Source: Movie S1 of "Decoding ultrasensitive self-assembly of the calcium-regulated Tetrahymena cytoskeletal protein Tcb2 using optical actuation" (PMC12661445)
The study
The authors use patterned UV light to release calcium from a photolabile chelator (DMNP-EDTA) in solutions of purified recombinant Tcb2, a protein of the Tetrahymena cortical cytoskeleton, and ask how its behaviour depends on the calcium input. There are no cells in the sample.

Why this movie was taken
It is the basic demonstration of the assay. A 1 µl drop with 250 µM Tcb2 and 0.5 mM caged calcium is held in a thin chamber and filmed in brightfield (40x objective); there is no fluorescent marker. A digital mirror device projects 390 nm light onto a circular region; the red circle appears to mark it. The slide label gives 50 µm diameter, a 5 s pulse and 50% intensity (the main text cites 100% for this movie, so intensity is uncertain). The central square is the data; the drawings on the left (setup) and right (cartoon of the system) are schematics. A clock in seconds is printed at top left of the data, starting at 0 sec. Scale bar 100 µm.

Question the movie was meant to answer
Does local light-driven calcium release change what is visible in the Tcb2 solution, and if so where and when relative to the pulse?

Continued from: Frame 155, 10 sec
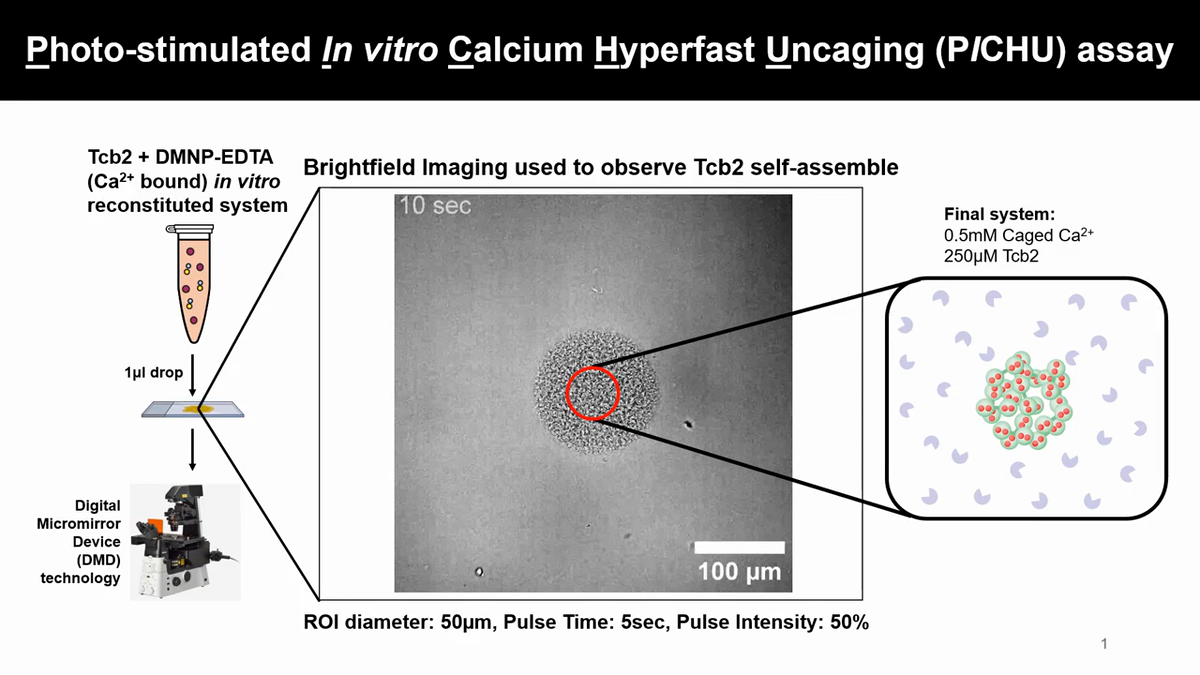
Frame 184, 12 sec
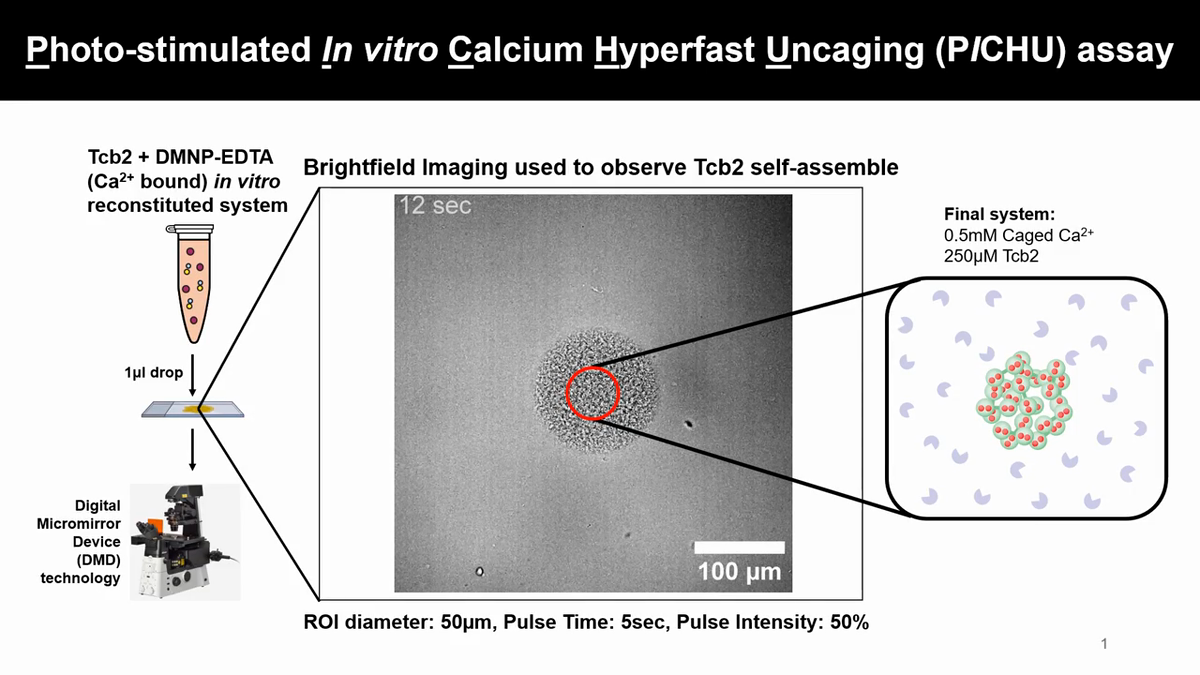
Tcb2 remains assembled in a stationary zone, now six seconds into the dark, but its margin is beginning to fade. The edge of the grain shifts by no more than about 1 µm and dense grain still fills the zone from centre to margin. Over these two seconds the outermost band nevertheless loses about a fifth of its darkness, on all sides, against about 5% or less in the inner collar and circle. Debris stays as sharp as before, so a loss of focus is unlikely to explain this.

The margin was supplied with calcium last and most thinly, so assemblies there should weaken first if calcium is leaving Tcb2. Reduced scattering probably means that protein is slowly being lost, although a local loosening of the assemblies would look the same. Related Tcb2 networks lose calcium quickly after the light goes off and then dissolve slowly as the proteins detach [PMC13035854].

The grain also does not clearly coarsen, as freely fusing liquid droplets might. That weakly favours a gel-like or otherwise arrested material, although very viscous or surface-attached droplets could look the same, and connectivity remains unresolved.

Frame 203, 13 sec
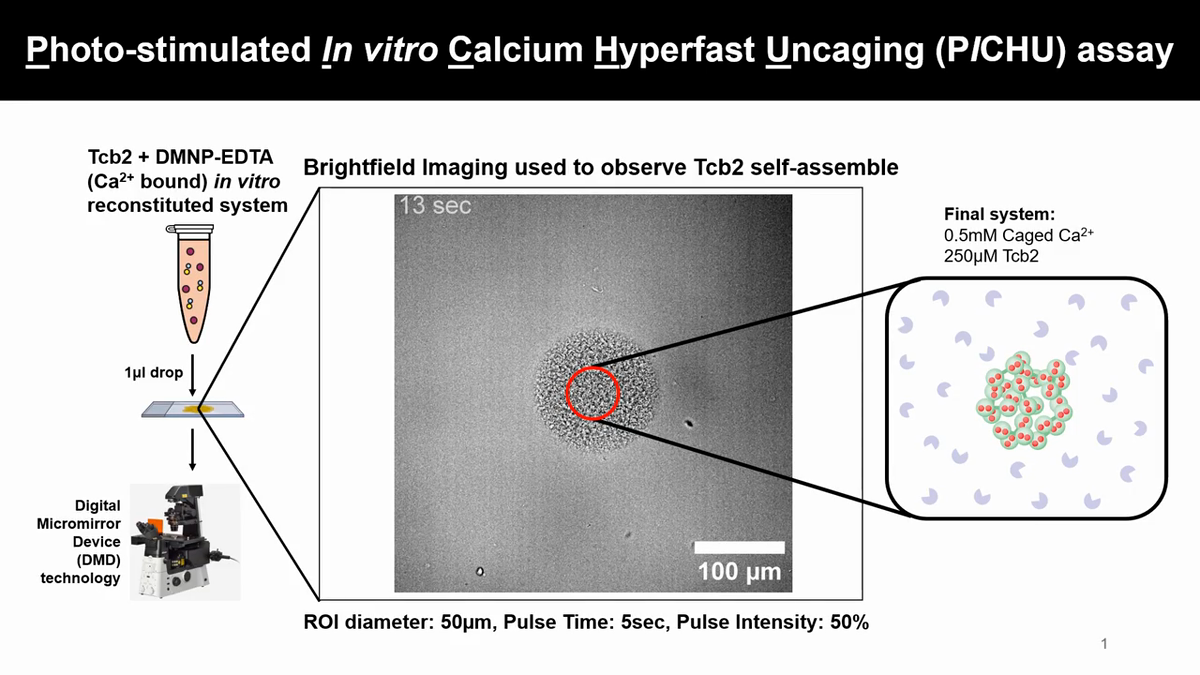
Tcb2 stays assembled while its margin goes on fading, now about seven seconds after the light went off. The limit of the grain stays within about 1 µm of its earlier position, but the outermost band loses a further 15% or so of its darkness and the inner collar about 6%, with the circle hardly changed. Loss graded from the edge inward is what would be expected if calcium was scarcest at the margin and assemblies there let go of protein first.

Most of the coarse grain also keeps its arrangement across this interval. Freely suspended micrometre-sized aggregates in a watery solution would be expected to jostle noticeably in that time, so the assemblies are probably restrained by links to one another, by sticking to the chamber surface or by a viscous surrounding. That is compatible with a network but does not prove one.

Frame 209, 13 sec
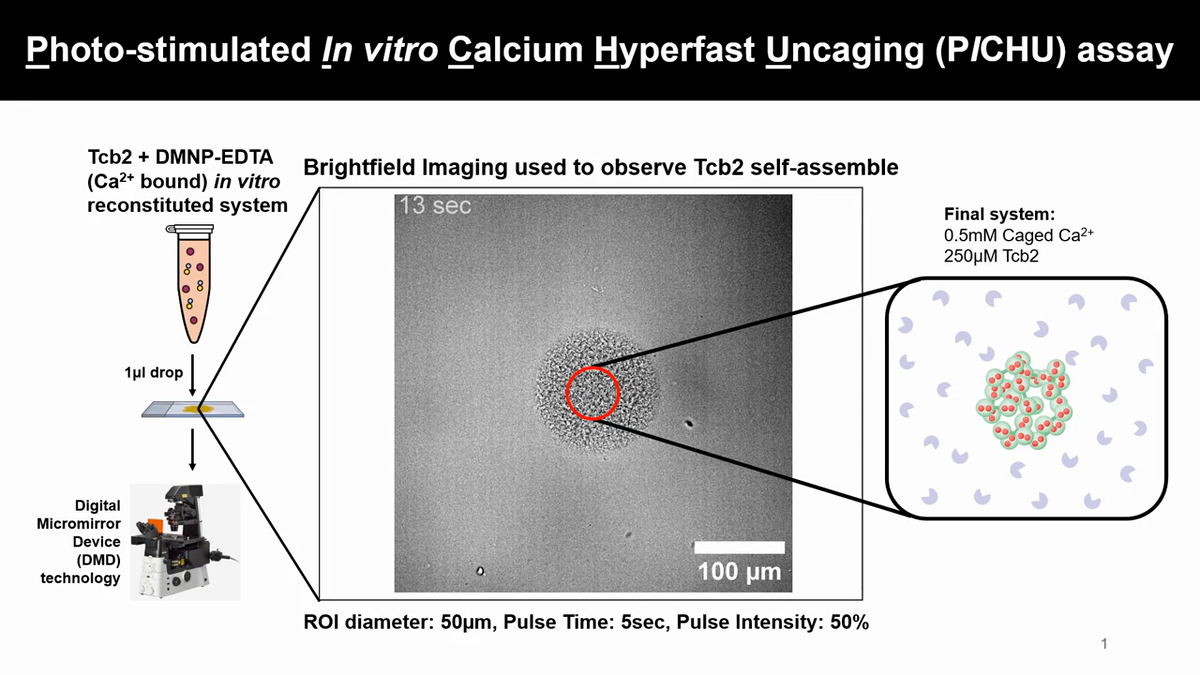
Tcb2 does not visibly change over this fraction of a second. The assemblies still fill the lit circle and the surrounding collar, and the limit of the grain stays where it was to within about 1 µm. The outermost band remains weaker than it was at its fullest, and any further fading here is within the measurement error, as expected for a slow loss sampled over so short an interval.

Seven to eight seconds after the pulse, the material is therefore persistent but not fully stable at its margin. Brightfield cannot show whether Tcb2 and calcium are also exchanging with the solution, because turnover without net loss would leave the grain unaltered. What the movie supports so far is that a local light pulse is followed within about a second by visible Tcb2 assembly, that assembly spreads well past the light and continues for about two seconds after it, and that the product then persists in the dark while fading slowly from the edge.

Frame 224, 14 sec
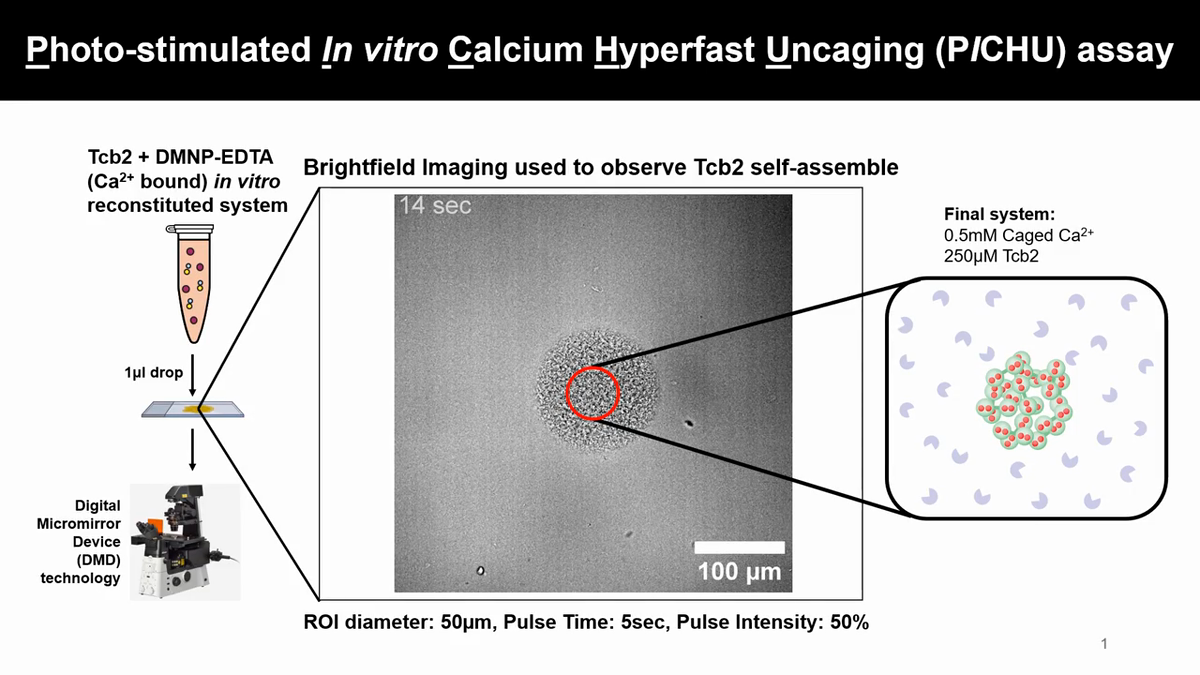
Tcb2 remains assembled more than eight seconds after the pulse, but it keeps fading slowly from the margin. The limit of the grain stays within about 1 µm of its previous position and grain fills the zone from centre to margin. In this second the outermost band loses roughly another 13% of its darkness, to about half of its fullest value, against about 5% in the inner collar and 3% in the circle.

The grain itself keeps its size and contrast, and much of its pattern can still be matched across the interval, moving only with the slow drift of the whole sample. The assemblies thus seem to thin in place rather than disperse, contract or merge. Slow detachment of Tcb2 as calcium leaves it would explain this, with the poorly supplied edge leading; a slow structural change that scatters less light remains possible. The restraint on the grains, whether links between them, attachment to the surface or high viscosity, still holds.

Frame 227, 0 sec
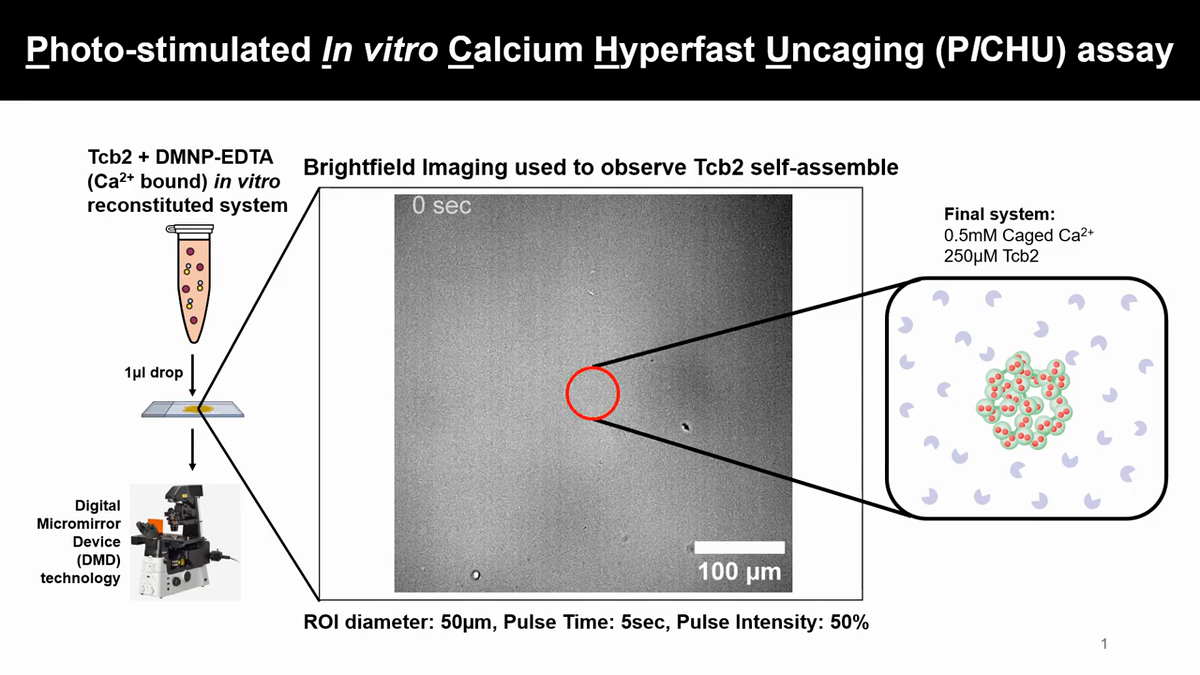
Tcb2 has not dissolved here. The clock runs back from 14 to 0 sec, so the clip has restarted and shows the same solution before the pulse, with calcium presumably caged and protein dispersed. The same debris lies around the circle, which now holds only fine background grain. The abrupt loss of the assemblies is therefore no evidence of reversibility. The slow fading of the margin before the restart does point that way, and in a companion recording with a smaller lit spot the assemblies fade further over about 25 s of darkness, but whether this zone would have dissolved completely remains unknown.

The contrast confirms that the dense grain formed during this run and was not there beforehand. Between start and end, several landmarks share a displacement of about 5 to 6 µm. The grain in the assembled zone drifts the same way at a similar rate, so the sample or stage probably moved slowly as a whole, carrying the assemblies along. A shared shift does not resemble outward flow, so diffusion of calcium remains the better explanation for the spread.

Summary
Tcb2 is an EF-hand protein that appears to assemble when it binds calcium, here freed from DMNP-EDTA by light. At clock 0 the solution has only fine background grain, so no large assemblies exist. The pulse begins near 1 sec, and its glare hides the lit circle. Coarse grain appears just outside the rim at about 2 sec. It spreads as a nearly circular collar to about 20 µm past the rim at 3 sec and 33 µm at 5 sec, slowing somewhat as it goes. When the glare ends near 6 sec, grain also fills the circle. The zone then gains roughly 5 µm more in the dark at about half the earlier speed, reaching about 40 µm past the rim, and stops near 8 sec. The grain persists to 14 sec in the same places, but from about 10 sec the zone fades slowly: its outer band loses about half its darkness and the circle about 15%. The clip then restarts. Calcium diffusion with capture by fresh Tcb2 probably explains the spread and arrest, but calcium was not imaged here.

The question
Yes: a local pulse is followed by a visible change in the Tcb2 solution. The movie answers where and when clearly outside the circle, but only partly inside. The 0 sec frame shows no coarse grain. The 2 to 5 sec frames show the collar appearing about a second after light onset and expanding into solution outside the target. The 6 and 7 sec frames show grain inside and growth for about two seconds after the pulse; 8 to 14 sec show persistence with slow fading from the margin. Glare hides when the interior assembled. This movie alone cannot prove that calcium acting on Tcb2 is the cause, because it contains no control. Companion movies help: an EF-hand 4 mutant given a stronger pulse shows the glare but no grain, so light alone does not make it, and a calcium indicator brightens much less when Tcb2 is present, as expected if Tcb2 takes up the released ions.

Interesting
First, assembly covers about 5.7 times the drawn circle's area, then stops about two seconds after the light. The grains stay in place while the edge advances, so new assembly rather than swelling or flow carries the front. This could mean a calcium threshold fed by a finite supply. I am confident of the spread, moderately of the explanation, because stray light may contribute. A calcium indicator in the same drop, varied pulse lengths and a measured light profile would test it.

Second, the zone fades from the margin inward in the dark while the limit of its grain barely retreats. Tcb2 may detach slowly where calcium was scarcest; slow dissolution after light-off has been described for related networks [PMC13035854]. I am confident of the fading, moderately of the cause, because a loosening that scatters less light would look similar. Longer filming, labelled Tcb2 and added chelator would help.

Third, the grain keeps much of its arrangement and does not clearly coarsen through nearly nine seconds of darkness. It could be a network or arrested gel, or viscous or surface-attached droplets. Persistence is clear; the material state is not. Photobleaching recovery and bead tracking would test exchange and connectivity.

